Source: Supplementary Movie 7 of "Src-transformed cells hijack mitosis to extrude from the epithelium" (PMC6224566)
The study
The authors switch on the oncogene vSrc in scattered cells of the enveloping layer (EVL), the simple flat epithelium covering the early zebrafish embryo, and study how these cells behave among normal neighbours in living embryos.

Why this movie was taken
It is the control without vSrc, for comparison with cells expressing myr-Cherry-vSrc. Embryos come from a line expressing Cyclin B1-GFP in the EVL (Krt18:CcnB1-GFP; green, a cell cycle marker reporting the amount and location of Cyclin B1), crossed with a line carrying tamoxifen-inducible Gal4 in the EVL. They were injected with UAS:myr-Cherry, so a mosaic of cells carries a red membrane marker; other EVL cells lack red. Tamoxifen was added at 50–70% epiboly, and live confocal imaging began around the tailbud stage. One merged panel. Movies of this type were taken over 8 h; the frame interval is not stated and no clock is printed (only a colour bar labelled Time). Scale bar 10 µm.

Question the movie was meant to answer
How do the level and location of Cyclin B1-GFP change over time in control EVL cells, and what do these cells do meanwhile?

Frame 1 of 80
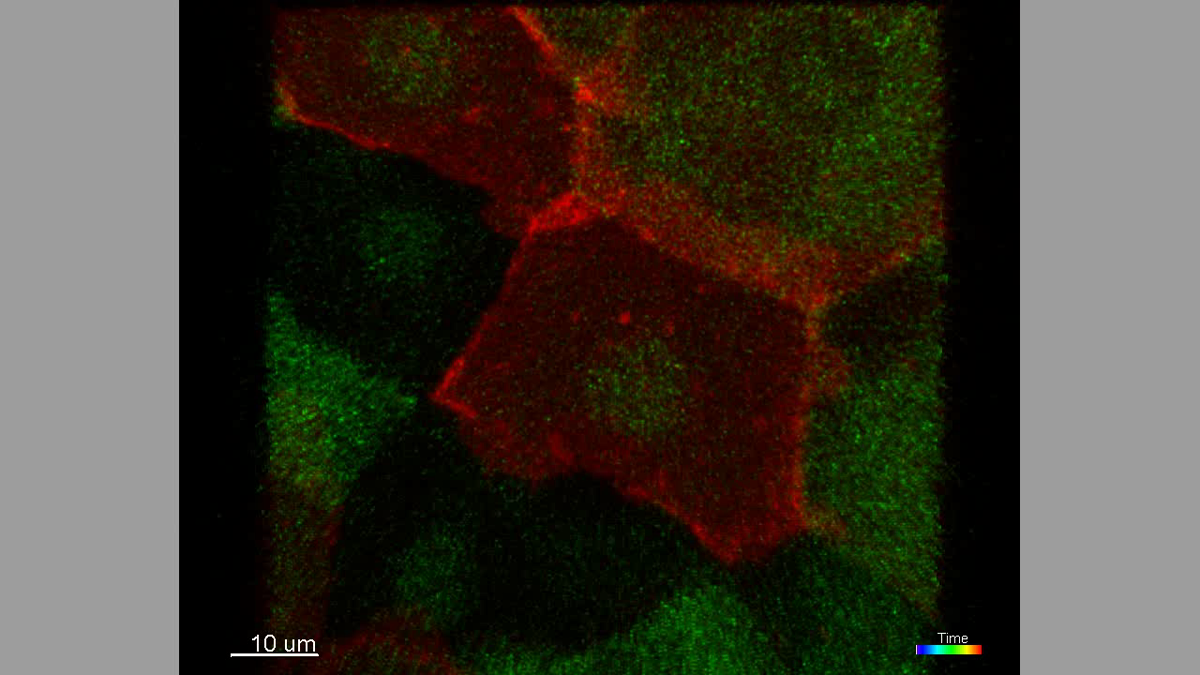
The enveloping layer is a one-cell-thick squamous epithelium that seals the zebrafish embryo, its flat polygonal cells held together by apical junctions. In vSrc experiments, oncogene-expressing cells sit among normal ones; here tamoxifen-activated Gal4 drives only myr-Cherry, so the movie asks what Cyclin B1 does when a cell carries the driver and membrane tag without vSrc. In cycling cells generally, Cyclin B1 builds up in the cytoplasm through S and G2, enters the nucleus with Cdk1 at mitotic entry, and is destroyed by APC/C from metaphase onward.

The layer is intact and in interphase: the central myr-Cherry cell lies spread about 40 µm across, with angular, membrane-lined contacts and no mitotic rounding. A few Cherry puncta inside it are probably endocytic vesicles. Its Cyclin B1-GFP is low and concentrated in a faint central patch about 10 µm wide, as it is in the other labelled cell and two unlabelled neighbours. This may be nuclear reporter, or simply the thicker cell body around the nucleus. Several other cells hold more GFP throughout their cytoplasm, including one that appears to carry Cherry. The cells are therefore probably at different cycle stages, although uneven transgene expression could also explain the difference.

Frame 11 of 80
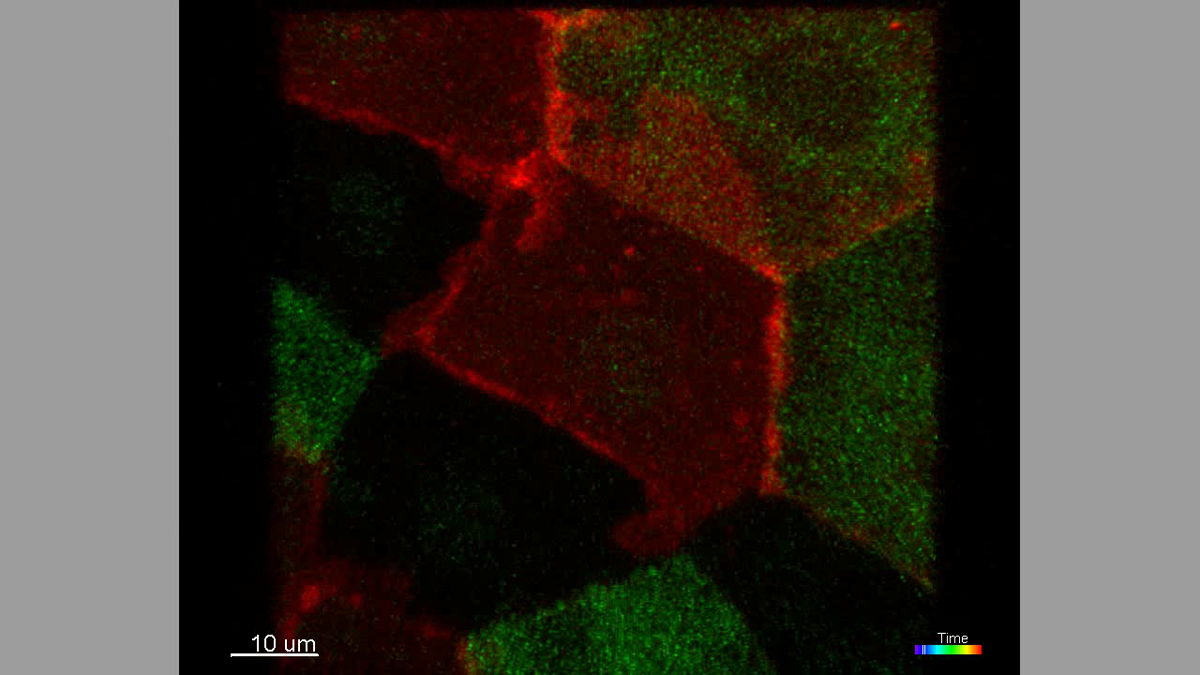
The central Cherry cell remains an interphase member of the sheet, but its margins are active. It keeps its straight junctional outline while thin myr-Cherry sheets reach past that line over neighbouring territory, advancing, shrinking and re-forming. The largest, toward the upper GFP-rich cell, first narrows almost to the junction, then spreads about 10 µm or more beyond it. Smaller flaps come and go at other corners. These are probably actin-driven basal lamellipodia; wild-type EVL cells of the gastrula carry basal protrusions pressed against the undersides of their neighbours [PMC2700972], so this activity does not require vSrc.

Cyclin B1-GFP has faded from the central patches of the Cherry cells and the two dim unlabelled neighbours, to about a third in the central cell, and an unlabelled cell on the lower right loses its moderate signal too. The GFP-rich cells do not dim, so bleaching is unlikely; turnover by APC/C-Cdh1 in cells newly in G1 fits better. The upper GFP-rich cell now shows a darker round area, probably its nucleus excluding cytoplasmic Cyclin B1, as in S/G2. No cell rounds or divides.

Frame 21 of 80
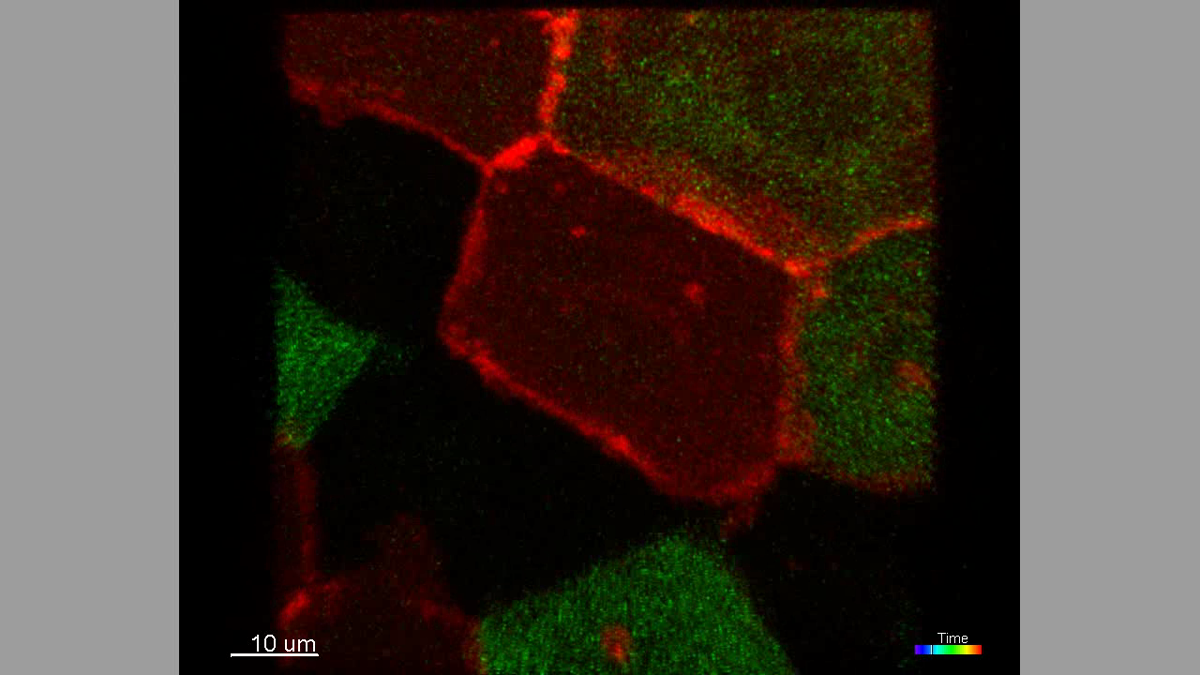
The GFP-rich cell on the right of the central cell is probably passing through mitosis. Cyclin B1-GFP concentrates in a bright patch where this cell is cut off by the field edge, strongest at frame 16 and nearly gone by frame 19. Then, within the single interval from frame 20 to 21, the cell's lower margin pulls in by about 8 µm and turns from slanted to straight. This order fits Cyclin B1–Cdk1 entering the nucleus, envelope breakdown releasing the reporter, and then either cortical rounding or a furrow closing beyond the field edge; the abruptness and the delay of four or five frames after the patch favour the furrow. With no chromosome marker and the cell cropped, an ordinary contraction is still possible.

The central Cherry cell stays flat and in interphase, its central Cyclin B1-GFP now barely detectable, as in the dim unlabelled neighbours. Its large sheet toward the upper cell narrows, sends out a finger-like lobe around frame 18, then shrinks to a thick band along the junction, so protrusion remains cyclical. The upper cell still keeps GFP mainly outside its dark nuclear area. The lower GFP-rich cell acquires a persistent Cherry spot, perhaps membrane taken up from a neighbour.

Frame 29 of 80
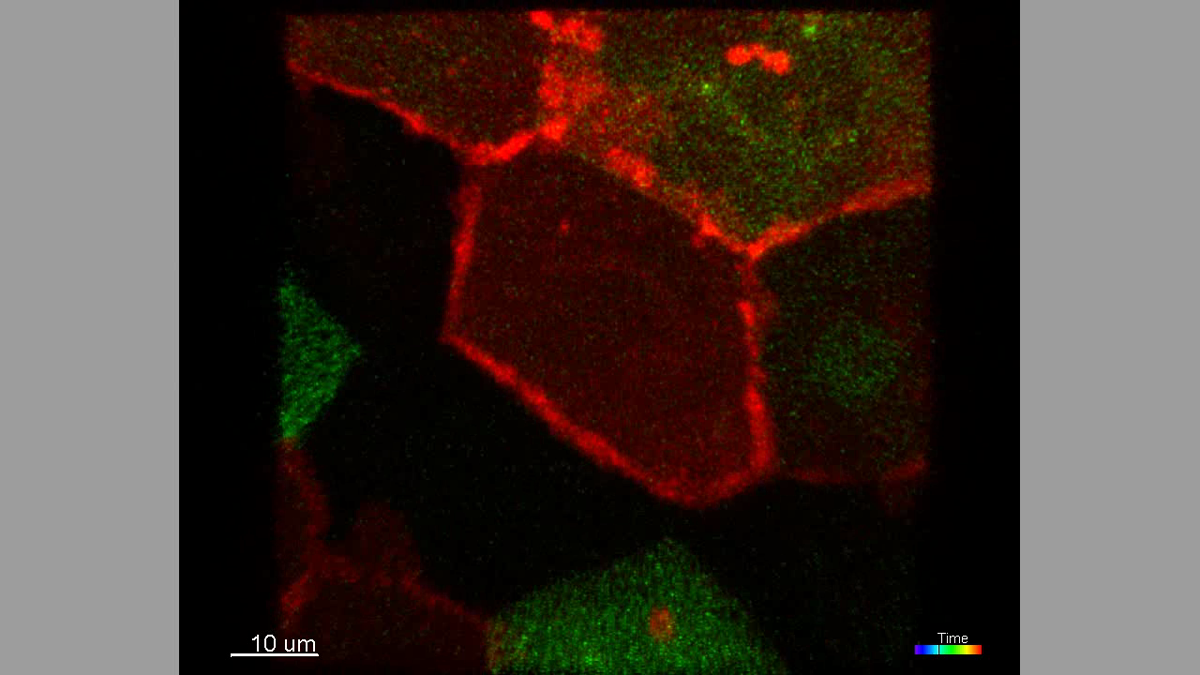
The GFP-rich cell on the right is probably leaving mitosis. Its cytoplasmic Cyclin B1-GFP falls steadily from about frame 24, leaving only a dim round patch about 10 µm wide by frame 29. Bleaching cannot explain such a selective loss, because the lower and left GFP-rich cells stay bright. APC/C-driven destruction fits best, strengthening the mitotic reading, and the remnant may be reporter in a re-formed nucleus. The cell also pushes its contacts with the central and upper cells outward by roughly 4–5 µm, as expected if it is re-spreading. No furrow or sister is visible, and one could lie outside the field, so division is unproven. Its faint patch resembles those of the dim cells at the start, which may therefore also have been newly in G1.

The central Cherry cell yields on that side but stays flat, with almost no Cyclin B1. Its sheet beneath the upper cell widens through frames 22–25, then retracts into a clumpy band. The upper cell gains a few small GFP specks, possibly centrosomal Cyclin B1 or vesicles.

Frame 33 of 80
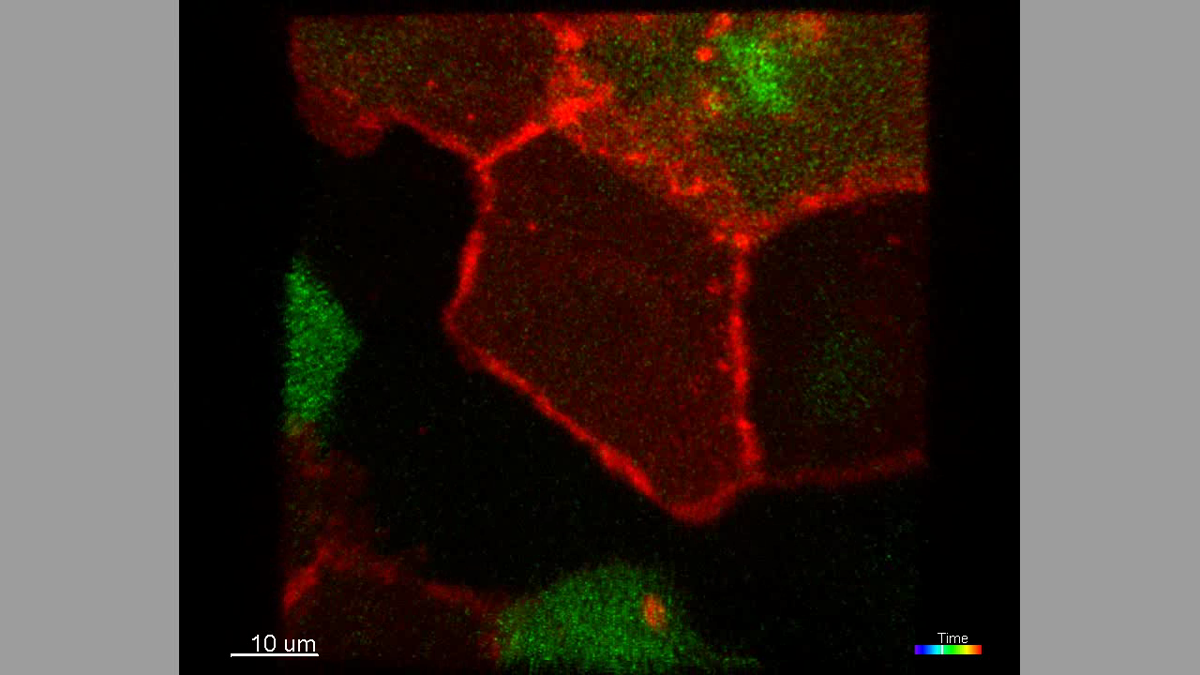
The upper GFP-rich cell is now probably entering mitosis, and this time its nuclear region is in view. Cyclin B1-GFP begins to fill the formerly dark nuclear area around frame 31, and by frame 32 forms a bright patch about 10 µm wide. This fits rapid nuclear import of Cyclin B1–Cdk1. By frame 33 the patch is smaller and irregular, perhaps because the envelope is breaking down or reporter is gathering on a forming spindle. The earlier specks flanked this area, which favours centrosomes, although Cherry overlaps the left one, so endocytic vesicles clustered there remain possible.

The lower GFP-rich cell keeps its reporter cytoplasmic, but its margin retracts and becomes rounder, mostly between frames 32 and 33. That could be early rounding or simple contraction.

The right cell's remnant keeps fading, consistent with continued Cyclin B1 destruction. The central Cherry cell stays flat and Cyclin B1-poor; its sheet toward the upper cell re-expands, while a flap onto the right cell appears and retracts.

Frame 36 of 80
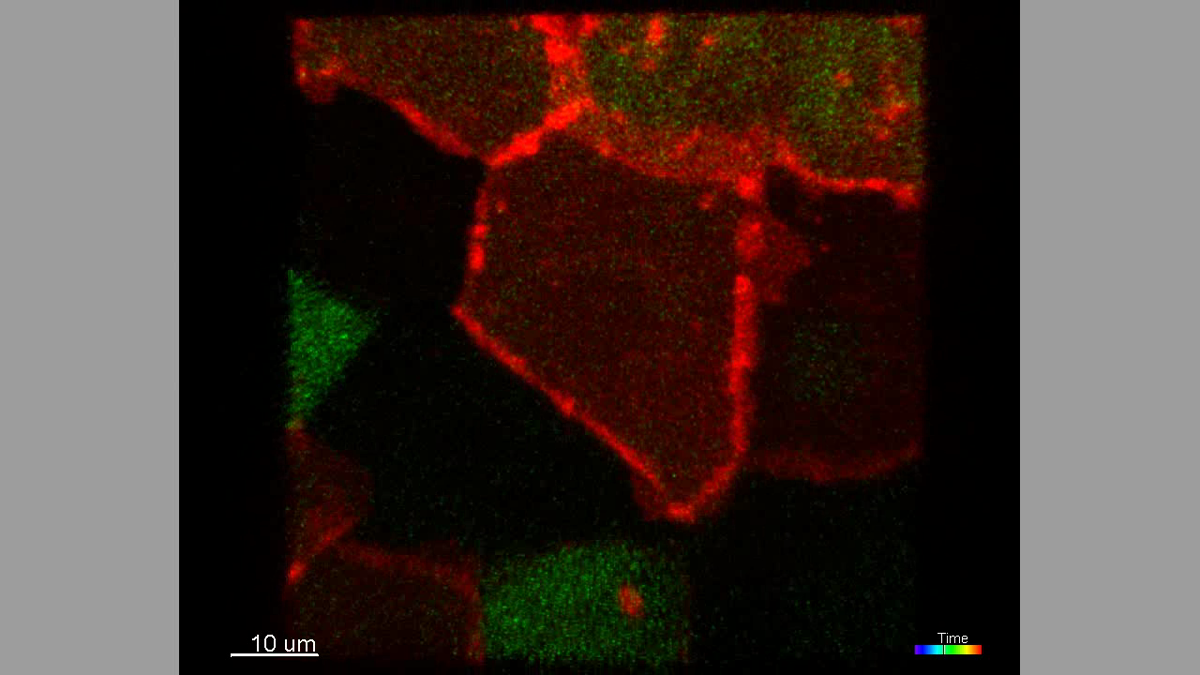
The upper GFP-rich cell has probably passed nuclear envelope breakdown and is changing shape for division. Its concentrated Cyclin B1-GFP patch becomes diffuse by frame 34 and stays so, as expected when nuclear reporter mixes with the cytoplasm, although some destruction could also contribute. The margin it shares with the central cell then pulls in, mostly between frames 35 and 36, carrying the three-cell corner about 9 µm toward the upper cell. Rounding or an opening furrow would do this. The right cell showed the same order of concentration, dispersal and abrupt retraction, so the two cells support each other's mitotic reading. No spindle is visible.

The central Cherry cell stays flat, its Cyclin B1 still low though creeping up, and its corner is drawn out while the contacts hold. Its sheet under the upper cell persists as a narrower band, while a new flap extends about 7–8 µm onto the right cell, whose remnant GFP keeps fading.

The lower GFP-rich cell becomes angular again but does not recover the roughly 8 µm of width it lost at frames 32–34, and its diffuse reporter has fallen by about a quarter since frame 33. A lasting retraction followed by Cyclin B1 loss fits division and mitotic exit better than a transient contraction, although its nucleus and any sister lie out of view.

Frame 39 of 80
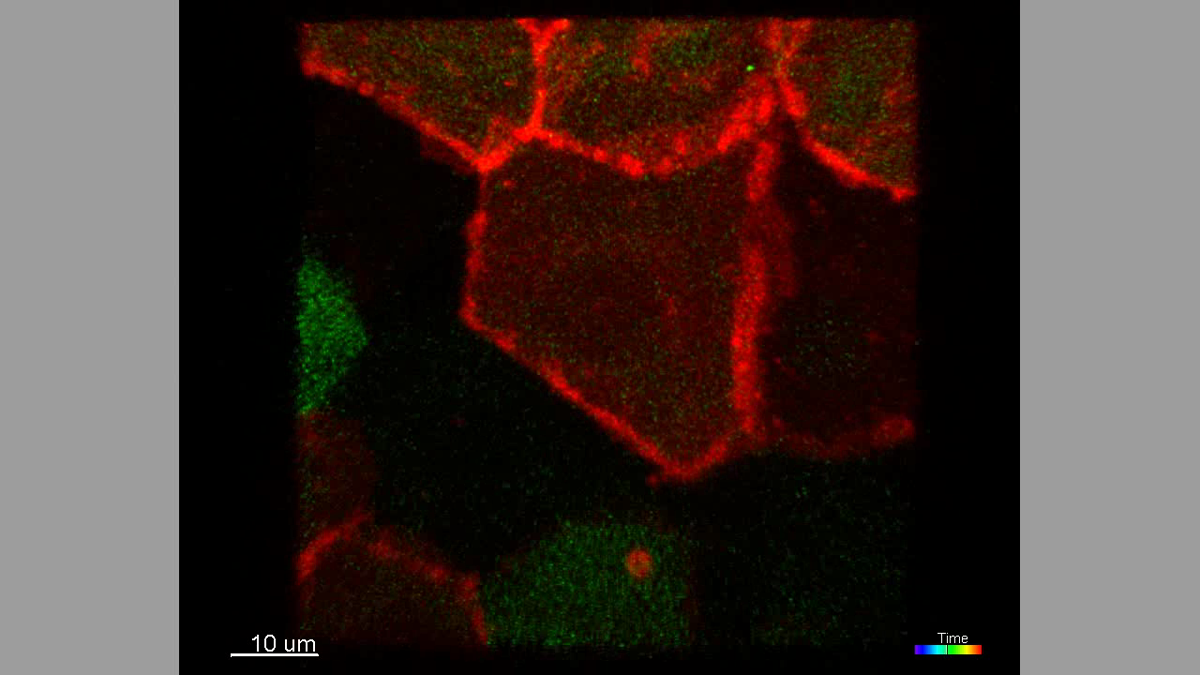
The upper GFP-rich cell divides within the plane of the sheet, which confirms its mitotic reading. The notch in its lower margin deepens from frame 37, and by frame 39 a myr-Cherry boundary separates two daughters. The furrow opens where the central and right cells meet, and their corner follows it about 8 µm inward without a visible gap, so junctions probably remodel as the actomyosin ring constricts. The retraction at frame 36 was therefore the start of this furrow.

Cyclin B1-GFP falls across the dividing cell, consistent with APC/C-driven destruction. Each daughter keeps a faint round patch, probably residual reporter in a re-forming nucleus. The tiny bright point beside the new boundary appears only once, so I would not call it a midbody.

The central cell stays flat, and its cytoplasmic Cyclin B1, though still low, has risen to about three times its frame-21 level, so a new round of accumulation has probably begun. Its sheet under the upper cell retracts to a beaded junction, while narrow flaps shift along its border with the right cell. The lower GFP-rich cell continues the decline that began around frame 34 and now holds about half its earlier Cyclin B1, while the left one stays bright, as expected of APC/C-driven destruction after mitosis.

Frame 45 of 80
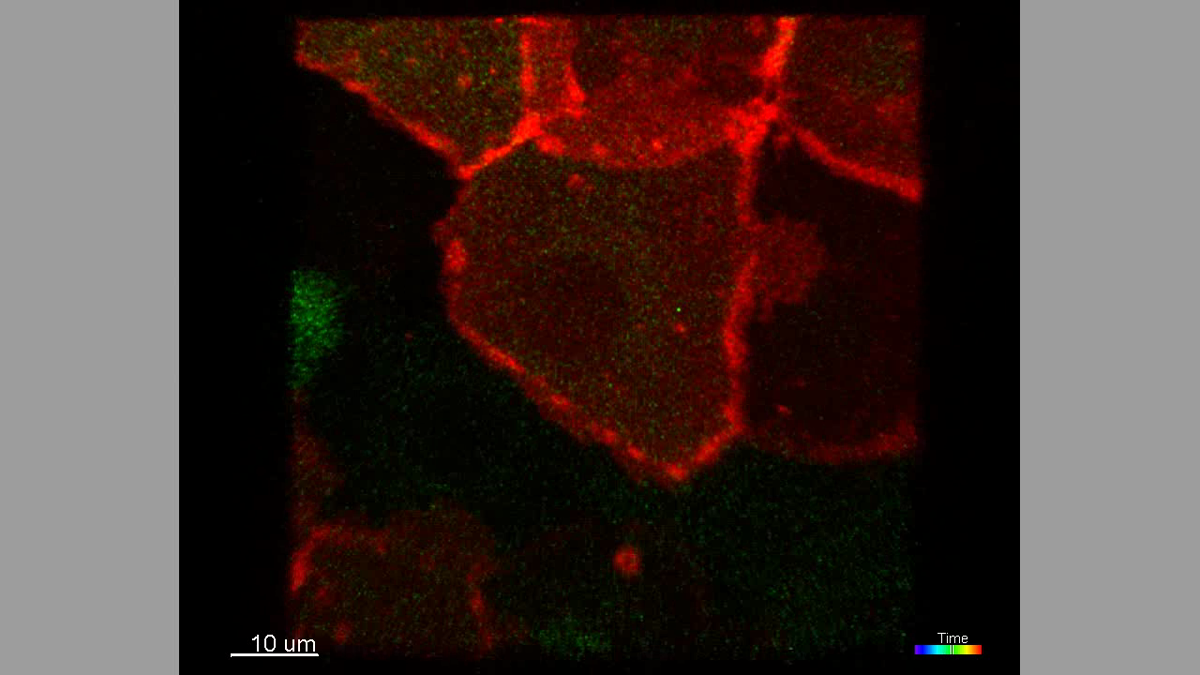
The lower GFP-rich cell is losing the last of its Cyclin B1. Its signal falls steadily until only a faint patch remains at the field edge by frame 45, while the left cell stays bright, so neither bleaching nor a general focus change explains it. Its lasting retraction and then this loss repeat the right cell's sequence, suggesting APC/C-driven destruction after division. No nuclear concentration or furrow came into view, so division is unproven.

The upper cell's daughters keep their shared boundary, and their residual nuclear Cyclin B1 fades to a trace, as expected of cells settling into G1. A thin streak of Cyclin B1-GFP about 6 µm long remains along their new boundary from about frame 40. Equally Cherry-rich junctions elsewhere lack it, so it is real reporter, perhaps trapped near a cytokinetic bridge, where APC/C reaches it slowly. EVL sisters in earlier gastrulae stay joined by such bridges for about 26 min [PMC8034978].

The central Cherry cell stays flat while its cytoplasmic Cyclin B1 rises further, to about four times its frame-21 level, around a darker round area about 10 µm wide that has stood out since about frame 41. It is therefore probably in S/G2, excluding new Cyclin B1 from its nucleus. Its sheet under the upper daughter regrows to about 8 µm, a left flap swells and retracts, and another reaches about 8 µm onto the right cell, so protrusion continues alongside cell-cycle progress.

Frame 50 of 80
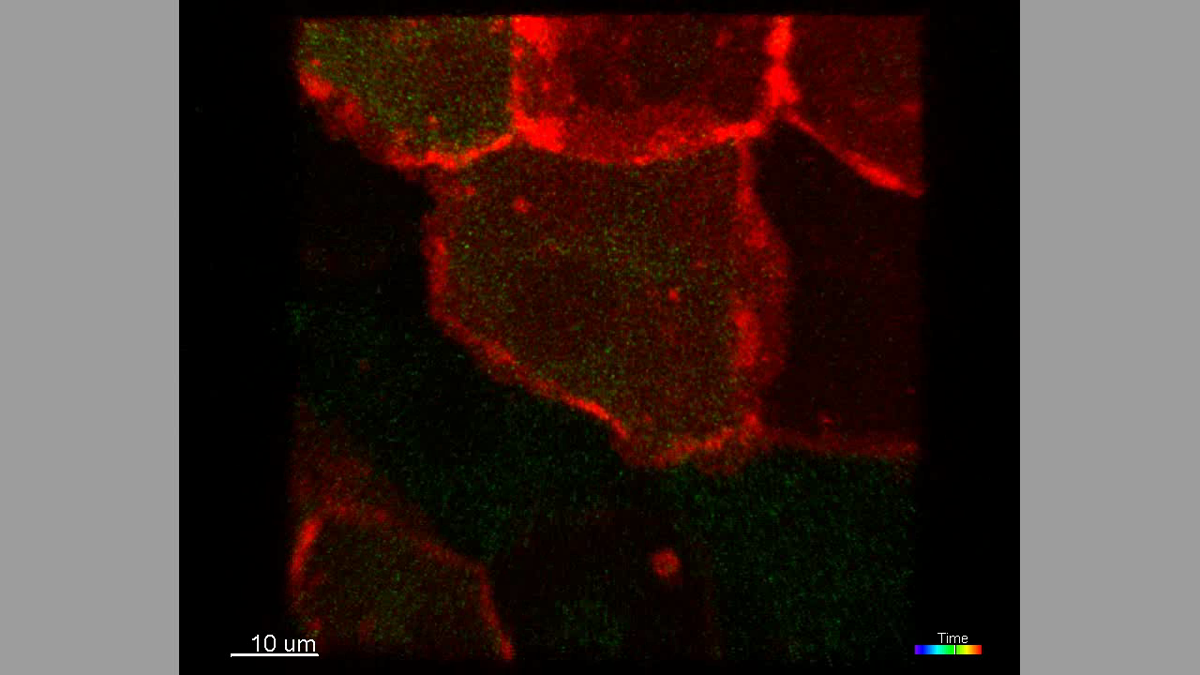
The central Cherry cell is probably continuing through S/G2. Its cytoplasmic Cyclin B1-GFP persists and strengthens slightly, while a darker round area about 10 µm wide, likely the nucleus, keeps excluding it. The upper-left and lower-left Cherry cells and the unlabelled cells below the central cell also brighten, but the right cell, the dark left neighbour and the upper daughters do not. This selectivity favours cell-by-cell Cyclin B1 accumulation over a general brightness change. In the upper daughters the nuclear traces and the streak on their shared boundary are almost gone by frame 50, completing reporter loss after that division.

The left GFP-rich cell's patch narrows and dims from frame 45, vanishing by about frame 49. The cell may be withdrawing from view or destroying Cyclin B1; at the field edge these cannot be separated.

No cell visibly rounds or divides. The central cell's large flap onto the right cell retracts by frame 47, then a broader, shallower band forms along that border by frame 50. Its sheet under the upper daughter shrinks after frame 48, and its lower corner extends, withdraws and spreads again. The upper-left cell's lower margin bows outward at frame 50. Protrusive cycling thus continues in interphase.

